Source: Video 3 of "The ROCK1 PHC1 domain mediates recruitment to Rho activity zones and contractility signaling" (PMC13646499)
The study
The authors use live TIRF microscopy of adherent human U2OS cells to ask how ROCK1 is coupled to Rho activity during cell contraction signalling, using truncated and mutated ROCK1 constructs and light-triggered perturbations.

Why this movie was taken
It compares small pieces of the ROCK1 C-terminus. Three cells are shown, each as a greyscale pair. Left of each pair: mCitrine-GEF-H1 C53R, a constitutively active Rho activator expressed to stimulate the signalling network and used as a stand-in for local Rho activity. Right: an mCherry-tagged ROCK1 fragment: (A) mPHC1, the PH and C1 domains together; (B) mPH, the PH part alone; (C) mC1, the C1 part alone (the caption text for C says mPH, but the frame label and paper say mC1). TIRF shows signal close to the attached cell surface. One frame every 8 s (7.5/min); printed clock 00:00 to 29:52 min:sec. Scale bars 10 µm.

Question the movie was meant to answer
How does the signal of each ROCK1 fragment behave in space and time compared with the GEF-H1 signal in the same cell?

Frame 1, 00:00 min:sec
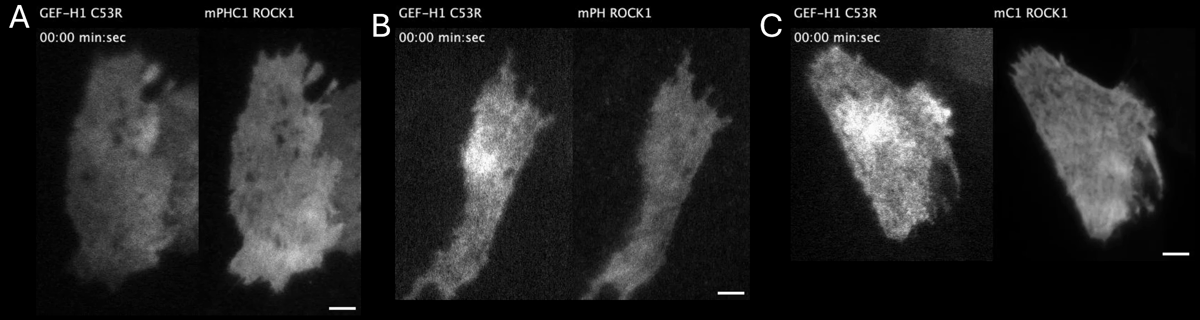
These are adherent U2OS cells whose contraction network is driven by GEF-H1 C53R, a Rho activator mutated so that microtubules no longer hold it inactive. From other work, active Rho recruits more GEF-H1 to the plasma membrane, amplifying itself, while Rho effectors such as ROCK1 drive myosin II contraction, and myosin in turn inhibits GEF-H1 after a delay (PMC7710677); together these can produce local pulses and waves of Rho activity. ROCK1 carries a kinase domain, a long coiled coil with a Rho-binding region, and a C-terminal PH domain split by an inserted C1 domain. The test is whether this C-terminal tail, or either half alone, follows Rho activity.

The GEF-H1 signal is already uneven: it is concentrated in the mid-body of the mPH cell, and in the centre and along one side of the mC1 cell. In the mPHC1 cell it is weaker, but raised along the edge that faces a neighbouring cell, with its strongest patch toward one end (the near end). mPH and mC1 show no equally strong enrichment at those sites. mPHC1 fills the attached surface; it too is higher on the neighbour-facing side, but it is brightest at the far end, where GEF-H1 is weakest. A still image therefore mixes any Rho-linked pattern with fixed differences in cell thickness or membrane contact, which probably also cause the small gaps shared by both channels. One frame cannot distinguish membrane-bound from nearby cytosolic fragment, nor reveal pulses.

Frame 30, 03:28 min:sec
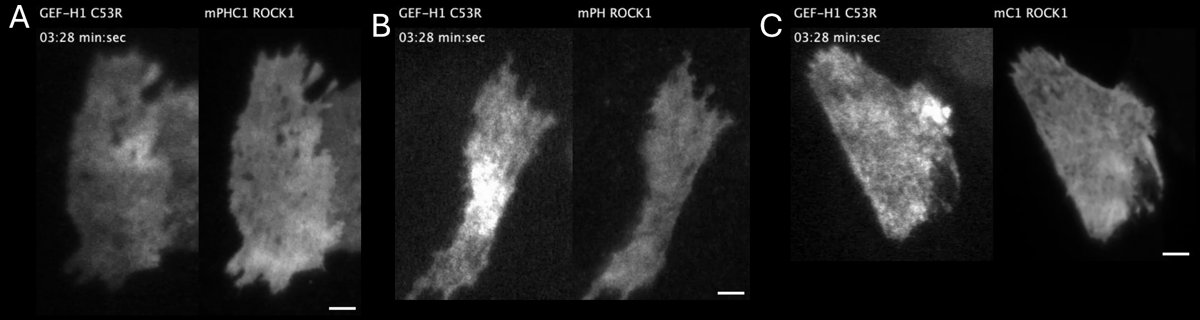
The Rho network is now clearly excitable in two of the cells. In the mPH cell, GEF-H1 surges through the mid-body by 00:16, spreads toward the narrow tail by 00:56 and is lost by 01:28. After a quiet phase it brightens at the broad end from 02:16, fills the mid-body by 02:48 and is moving tailward now, so one cycle takes a little over 2 min. In the mPHC1 cell, the edge patch grows into a wave that crosses the attached surface, travelling roughly 30 µm between 01:28 and 02:48; a new patch is now forming near its origin. Self-amplifying Rho activation followed by delayed inhibition probably drives both. The mC1 cell differs: its central GEF-H1 fades while the side patch persists and intensifies.

mPHC1 travels with the wave. Against its high baseline it brightens in the near half by 01:12–01:36, in the middle by 02:00 and in the far third by 02:24–02:48, and dims again where GEF-H1 has passed. In mid-cell it gains about a third while GEF-H1 doubles, with no visible delay. This piece lacks the coiled-coil Rho-binding region, so the tail has its own link to the Rho network. mPH and mC1 show no comparable pulse or wave.

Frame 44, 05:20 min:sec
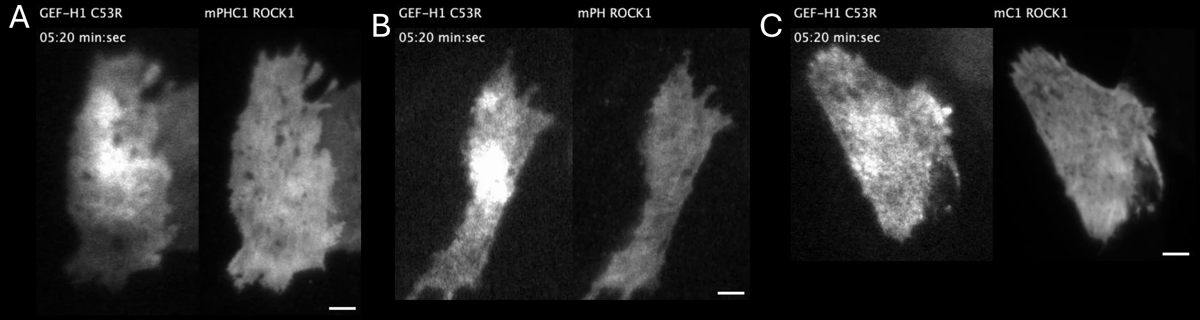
The mPHC1 and mPH cells have refired. In the mPHC1 cell, Rho activation builds almost in place for about a minute, as the GEF-H1 patch at the neighbour-facing edge strengthens until 04:40. By 05:04 it has spread to the opposite edge, where a second lobe appears, and by 05:20 it advances along the cell while its origin dims. This fits slow local build-up, then rapid self-amplifying spread with inhibition behind. mPHC1 repeats each step at the same time: it rises modestly at the edge patch during the build-up, then brightens in both lobes by 05:04 and by about a third in mid-cell by 05:20. A second wave with the same match makes recruitment linked to Rho activity the best reading.

The mPH cell loses its tailward pulse by 03:44 and stays quiet for about a minute. GEF-H1 then appears at the edge just above the neck by 05:04 and bursts through the mid-body by 05:20, about 3 min after the previous onset, so the cycle length varies. mPH shows no burst-like rise. In the mC1 cell the side patch weakens as central GEF-H1 recovers, so that patch is not simply persistent. mC1 rises by a few percent around 05:20, but evenly across the cell, which is not local recruitment.

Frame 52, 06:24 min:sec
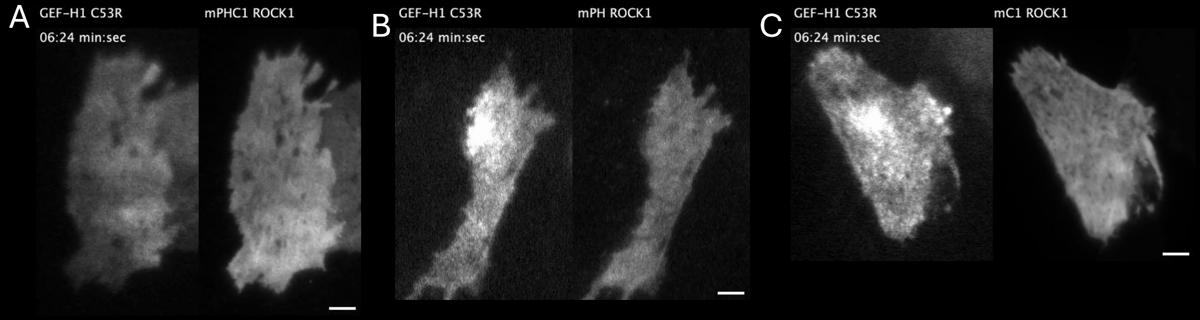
The Rho wave in the mPHC1 cell breaks up and dies out. By 05:44 its GEF-H1 has split into a strip along the free edge and a small focus advancing toward the far end. The strip is gone by 06:16, while the focus fades only by 06:24. Delayed inhibition probably cleared the middle first, leaving activity where excitation arrived last. mPHC1 splits the same way: it forms a faint strip along that edge and a broader patch in the far third, while mid-cell, where GEF-H1 has cleared, loses what it gained. The far-third brightness is therefore the fragment riding the end of the wave, laid over a far tip that is bright at all times. The excess there at 00:00, which faded within about 45 s as GEF-H1 fell, probably marked the end of an earlier wave.

The mPH cell's burst fills the mid-body until about 05:52, then shrinks toward the broad end instead of ending in the tail, so its direction is not fixed. The mC1 cell gathers GEF-H1 into a compact central patch. Neither mPH nor mC1 responds comparably, which suggests that neither half alone is enough for clear recruitment, although these are different cells.

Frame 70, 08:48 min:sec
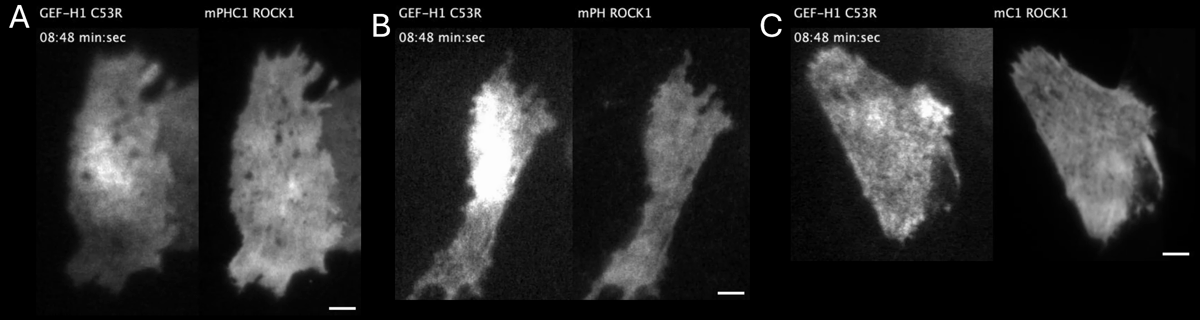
The Rho network goes quiet, then fires again in the mPH cell, where the last GEF-H1 patch shrinks against one edge and is gone by 07:36. A small mid-body focus appears by 08:24 and explodes through the mid-body within 24 s, the rapid spread expected of self-amplification, but stops short of the tail. This onset comes about 3.2 min after the last, so the cycle has lengthened since the first bursts; the previous burst's slow decay may have prolonged inhibition.

In the mPHC1 cell, a patch starts at the neighbour-facing edge by 06:48, builds for about a minute, then crosses the cell's width to the opposite side by 08:48. mPHC1 loses its far-third excess as the last GEF-H1 there fades, brightens at the new edge patch by 07:20 and gains about 30% in mid-cell as the wave crosses. Rise and fall again match GEF-H1 in place and time, so the fragment must bind and release quickly compared with the minute-long wave.

The mC1 cell's activity moves from the centre to the side patch, which peaks around 08:00–08:24. mC1 does not gather there, and mPH shows no enrichment in the strong burst.

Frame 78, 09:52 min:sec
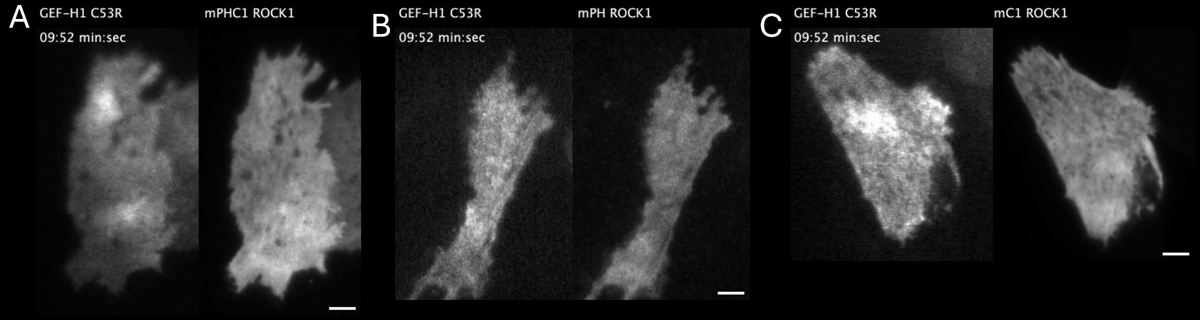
The Rho bursts in two cells now clear from the inside out. In the mPH cell, GEF-H1 advances slightly tailward until 08:56. By 09:12 it has left the mid-body, where this burst began, and survives as two lobes, at the broad end and in the neck. Both then fade, leaving a trace in the neck by 09:52, so the burst did go a little further tailward than I said. This order fits delayed inhibition ending activity first where it began.

The mPHC1 cell's wave also splits, into a strip along the free edge that condenses into a compact focus near the near end, and a second focus toward the far end. mPHC1 follows both branches. It brightens around the far focus and also, by roughly a tenth, at the near-end focus, where its lower baseline makes the gain easy to miss, while mid-cell falls back as GEF-H1 leaves. One fragment splitting with one wave argues against a simple end-to-end shift in lipids or membrane contact.

In the mC1 cell, GEF-H1 rebuilds centrally while the side patch weakens. mC1 rises by several percent, but across the whole cell and not at the centre alone, and mPH shows no comparable response.

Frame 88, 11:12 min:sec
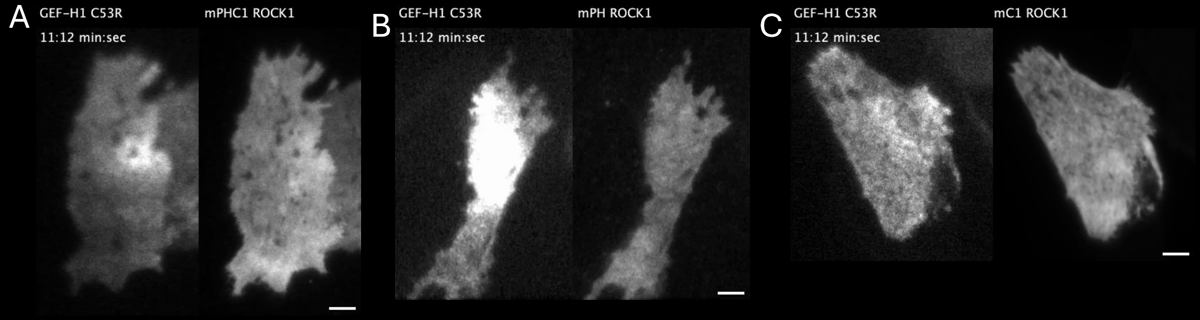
The mPH cell completes another excitable cycle, firing about 2.4 min after its last burst, so the longer gap before that was not a lasting slowdown. Its neck trace is gone by 10:16. GEF-H1 then gathers slowly at the broad end from 10:32, with a weaker focus above the neck by 10:48, and fills the mid-body by 11:12. The regions that cleared last therefore light up first, which does not fit simple recovery from inhibition. Residual Rho activity or local excitability may seed them. mPH gives no visible pulse even through this intense burst, which also argues against signal leaking between channels.

In the mPHC1 cell, both leftover foci fade and a new patch builds at the neighbour-facing mid-cell edge from about 10:32. mPHC1 does the same: it loses the near-end focus, its far-third excess declines as the GEF-H1 focus there drifts outward and dies, and it gains about a fifth at the new edge patch by 11:12. Even this small, stationary patch recruits the fragment, so recruitment does not require a travelling wave.

The mC1 cell's central GEF-H1 stays strong until about 10:08 and disperses, without a local change in mC1.

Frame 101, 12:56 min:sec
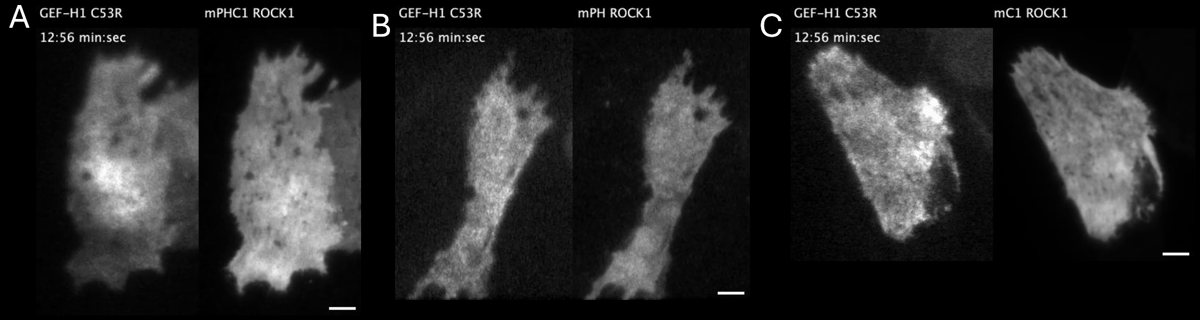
The mPHC1 cell shows its ROCK1 fragment moving with Rho activity step by step. GEF-H1 stays near its mid-cell edge until about 11:44, then crosses diagonally toward the opposite edge and the far end, weakening around 12:08 before strengthening again by 12:40. Self-amplification probably re-ignites the wave in recovered membrane. mPHC1 is raised in the same edge patch at 11:44, shrinks to a mild mid-cell focus at 12:08, and by 12:56 has gained about a third in the far third, just where GEF-H1 has almost doubled, while the edge it left dims. Because even the weakening and re-strengthening are copied, a fast and reversible link to Rho activity fits better than a slow after-effect. The movie does not show what mPHC1 binds.

In the mPH cell, the burst extends to the neck by 11:28, then collapses within about 40 s, leaving small edge remnants and a faint trace that reaches the tail by 12:24. In the mC1 cell, GEF-H1 condenses into the side patch, peaking near 12:40. mPH and mC1 still show no clear local response.

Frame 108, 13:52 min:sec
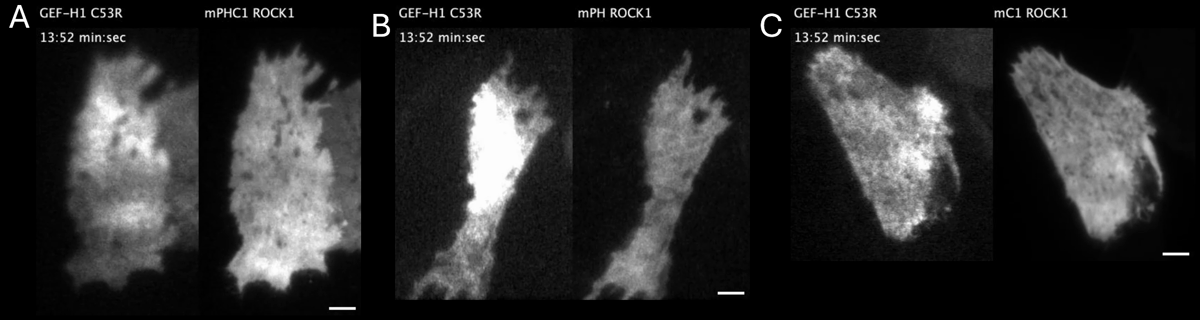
The mPH cell fires again, about 2.8 min after its last burst, and this time the seed lies at one edge just above the neck rather than at the broad end. GEF-H1 gathers faintly there by 13:28 and forms a distinct focus by 13:36. By 13:52 it fills the mid-body up to the broad end, while the neck and tail stay dim. Covering tens of micrometres in about 16 s is much faster than the mPHC1 cell's waves, so the recovered mid-body was probably close to threshold and fired almost together. mPH shows no matching burst.

In the mPHC1 cell, the wave sends a strip along the free edge toward the near end by 13:12. Its middle then clears, leaving a broad near-end lobe and a weaker far-side band by 13:52. mPHC1 takes the same path: it gains about a fifth in the near half, drops in the middle and rises in the far-side band, so by 13:52 it too has two lobes with a gap between them. Its far end still looks brightest overall, but that is mostly standing brightness, onto which the wave-linked change is added.

The mC1 cell's side patch tightens by 13:28, then dims slightly; mC1 does not gather there.

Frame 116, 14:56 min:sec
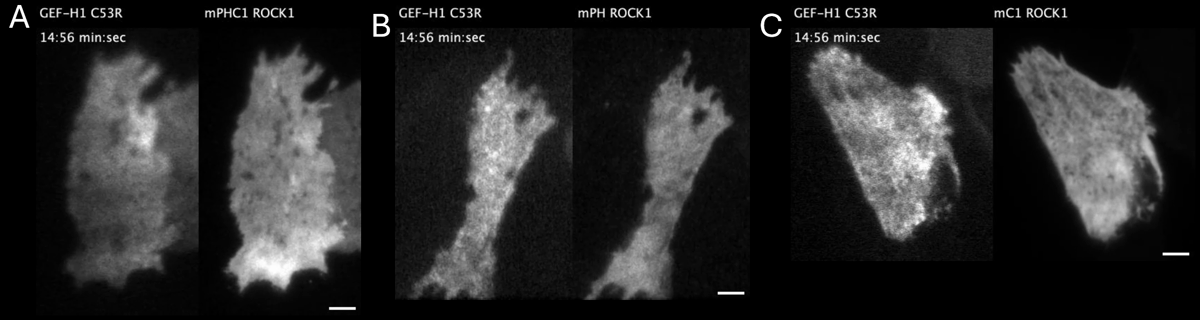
The Rho network in two cells is switching off, and mPHC1 leaves the membrane with it. In the mPHC1 cell, GEF-H1's far-side band fades by about 14:16, and its near-end lobe contracts into a small focus at the neighbour-facing edge by 14:56. mPHC1 drops in both lobes over the same minute, losing about a fifth where the lobes were strongest, and keeps only a faint rise at that edge focus. The far tip stays bright, making the end-to-end contrast look strong. GEF-H1 is faint there, but it too stands about a third above its level before this wave, so the tip does not contradict the match. The high standing signal at the tip probably reflects closer contact or more fragment within range, not extra Rho activity.

The mPH cell's burst holds until about 14:00, then collapses within 40 s. By 14:24 only an edge lobe at the broad end and a lower strip reaching the neck remain. The strip, which includes the seeding site, clears by 14:32 and the lobe by 14:48, again consistent with delayed inhibition ending activity last where it arrived late. mPH shows no matching collapse.

The mC1 cell keeps its side patch with minor fluctuations, and mC1 shows no local change.

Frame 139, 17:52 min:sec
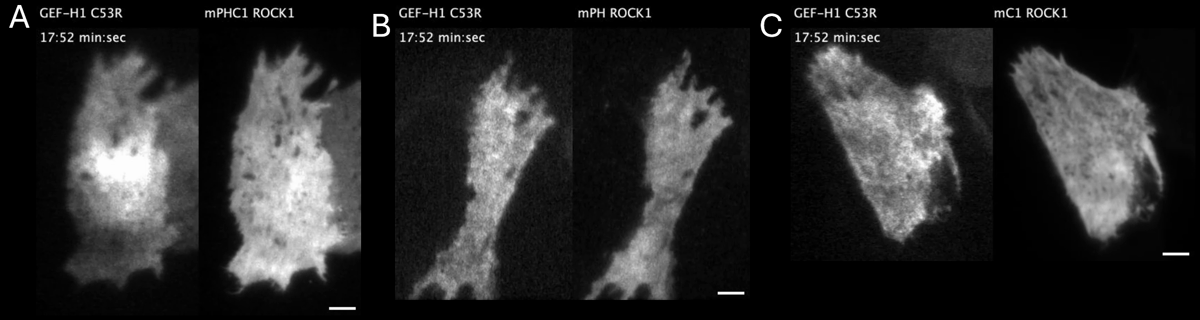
The Rho network in the mPHC1 cell rests for almost two minutes and then fires strongly, which gives a useful test of the fragment. The last GEF-H1 focus is gone by 15:20, and only a faint mid-cell band remains through 16:48. During this quiet phase the far-tip mPHC1 eases by about 5%, as the faint GEF-H1 there declines, and no local mPHC1 pattern moves. By 17:20 GEF-H1 ignites in mid-cell, and by 17:52 it spans the width and spreads toward the far end. mPHC1 brightens in the same mid-cell patch by 17:20 and is up by more than a third there by 17:52, while GEF-H1 roughly doubles. It looks broader and shifted toward the neighbour-facing side only because its resting level is higher there. Silence when Rho is quiet and an immediate rise when it fires argue strongly for recruitment.

The mPH cell gathers GEF-H1 in the mid-body by 15:52, bursts intensely by 16:16, reaches the broad end and neck by 16:48, and has mostly collapsed by 17:20. This burst comes about 2.3 min after the last, yet mPH shows no matching pulse. The mC1 cell's side patch persists and broadens by 17:52, without a local mC1 response.

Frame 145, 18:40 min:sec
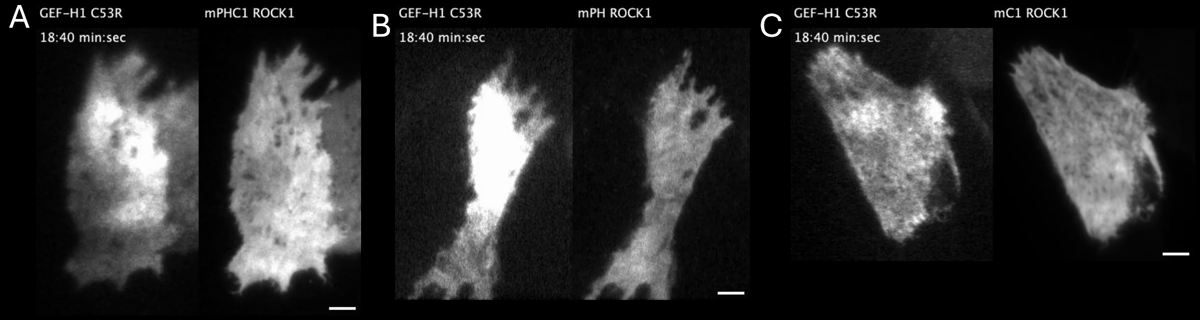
The Rho network in the mPH cell fires again, about 2.4 min after its last burst. GEF-H1 brightens faintly at the edge just above the neck by 18:08, near the 13:36 seeding site, and forms a distinct focus by 18:16. It then sweeps toward the broad end, filling most of the mid-body by 18:32, while the tail stays dim. This edge therefore probably reaches threshold easily, and self-amplification spreads activity through recovered membrane. mPH shows no visible enrichment even in this very intense burst.

In the mPHC1 cell, the wave spreads toward the far end by 18:24 and extends toward the near end. By 18:40 it has cleared from mid-cell on the free side, leaving an open ring around the gap: a near-end lobe, a band along the neighbour-facing side and a lobe toward the far end, as expected if inhibition follows behind. mPHC1 draws the same ring, dimming in the cleared patch and rising in all three arms, including the near-end lobe. Such a shape is hard to explain by a slow lag or a fixed regional difference.

The mC1 cell's side patch tightens until about 18:24, then weakens as central GEF-H1 builds; mC1 shows no local change.

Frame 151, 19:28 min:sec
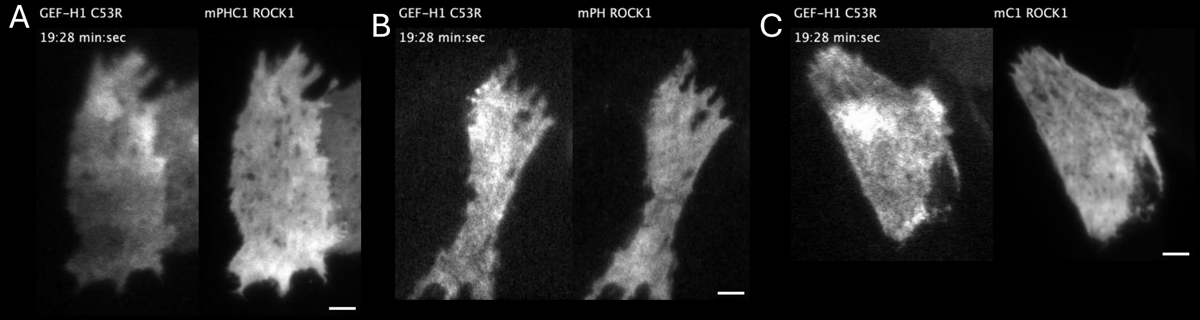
The Rho network is switching off in two cells, and mPHC1 retreats along the same path as GEF-H1. In the mPHC1 cell, GEF-H1 withdraws from mid-cell toward the neighbour-facing edge. Its lobe toward the far end fades by about 19:20, leaving a thinning edge strip and a near-end focus that are both dim by 19:28. mPHC1 keeps the same ring at 18:56–19:12, strongest at the near-end lobe and the edge relative to its own resting level, then loses it as GEF-H1 falls: mid-cell and the near half both drop by about 15%. The far tip is still the brightest place in absolute terms, but it hardly changes here, as expected of a standing difference in lipids, thickness or membrane contact.

The mPH cell's burst stays intense until about 19:04, then mostly collapses by 19:28. The neck side, where this burst began, clears before the broad end, again as expected of delayed inhibition. A weak GEF-H1 signal extends into the neck and tail, while mPH does not follow.

In the mC1 cell, the central GEF-H1 patch strengthens as the side patch weakens; mC1 does not gather at the centre.

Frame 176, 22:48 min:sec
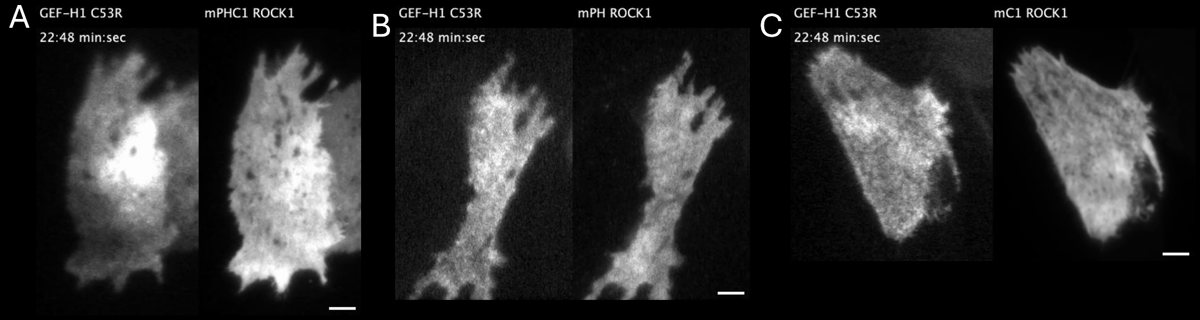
The Rho network in the mPHC1 cell recovers and fires again, and its fragment rises with it. GEF-H1 falls to a faint mid-cell band by 20:00 and rests through 21:44. It reignites by 22:16 along the neighbour-facing edge, where the previous wave lingered, then spreads intensely across mid-cell by 22:48. Local excitability or residual activity may favour that edge. mPHC1 shows no moving pattern during the rest, only a slow rise over much of the cell. It then brightens at the igniting edge by 22:16–22:32 and by about a quarter in mid-cell by 22:48, within the same front as GEF-H1. The slow rise and the fast wave response are therefore separate: the first goes on without Rho pulses, the second appears only with them.

The mPH cell rebuilds GEF-H1 from 20:32, is bursting by 21:04, a little over 2 min after its last burst, and has mostly collapsed by 21:44, while mPH shows no matching pulse. In the mC1 cell the central patch holds until about 21:04, then disperses, leaving a weak central band by 22:48, with no local mC1 response.

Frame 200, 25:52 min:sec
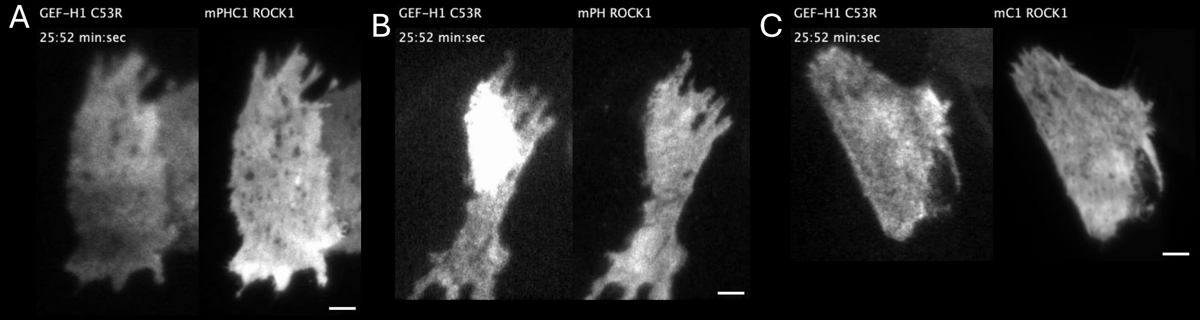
The Rho network in the mPHC1 cell completes a wave that clears in an unexpected order. By 23:20 GEF-H1 has crossed to the opposite side and spread toward both ends. The sheet breaks up from 23:44, and by 24:16 only a strong strip remains along the neighbour-facing edge where the wave ignited. That strip is nearly gone by 24:48. The origin clearing last weakens my rule that inhibition ends activity first where it began, so local excitability or sustained activation at that edge probably matters too. mPHC1 fills the same area at 23:20, breaks up with the sheet and is left with the same edge strip at 24:16, then loses it by 24:48; mid-cell falls by about a quarter. Only its standing far-tip brightness remains through 25:52. The fragment thus copies even this unusual clearing order.

The mPH cell bursts by 23:20, reaches the neck by 23:44, has collapsed by 24:16 and fires again by 25:52, this time from the broad end, keeping its roughly 2.5-min rhythm. The mC1 cell shifts GEF-H1 from its central band to the side patch. mPH and mC1 show no comparable response.

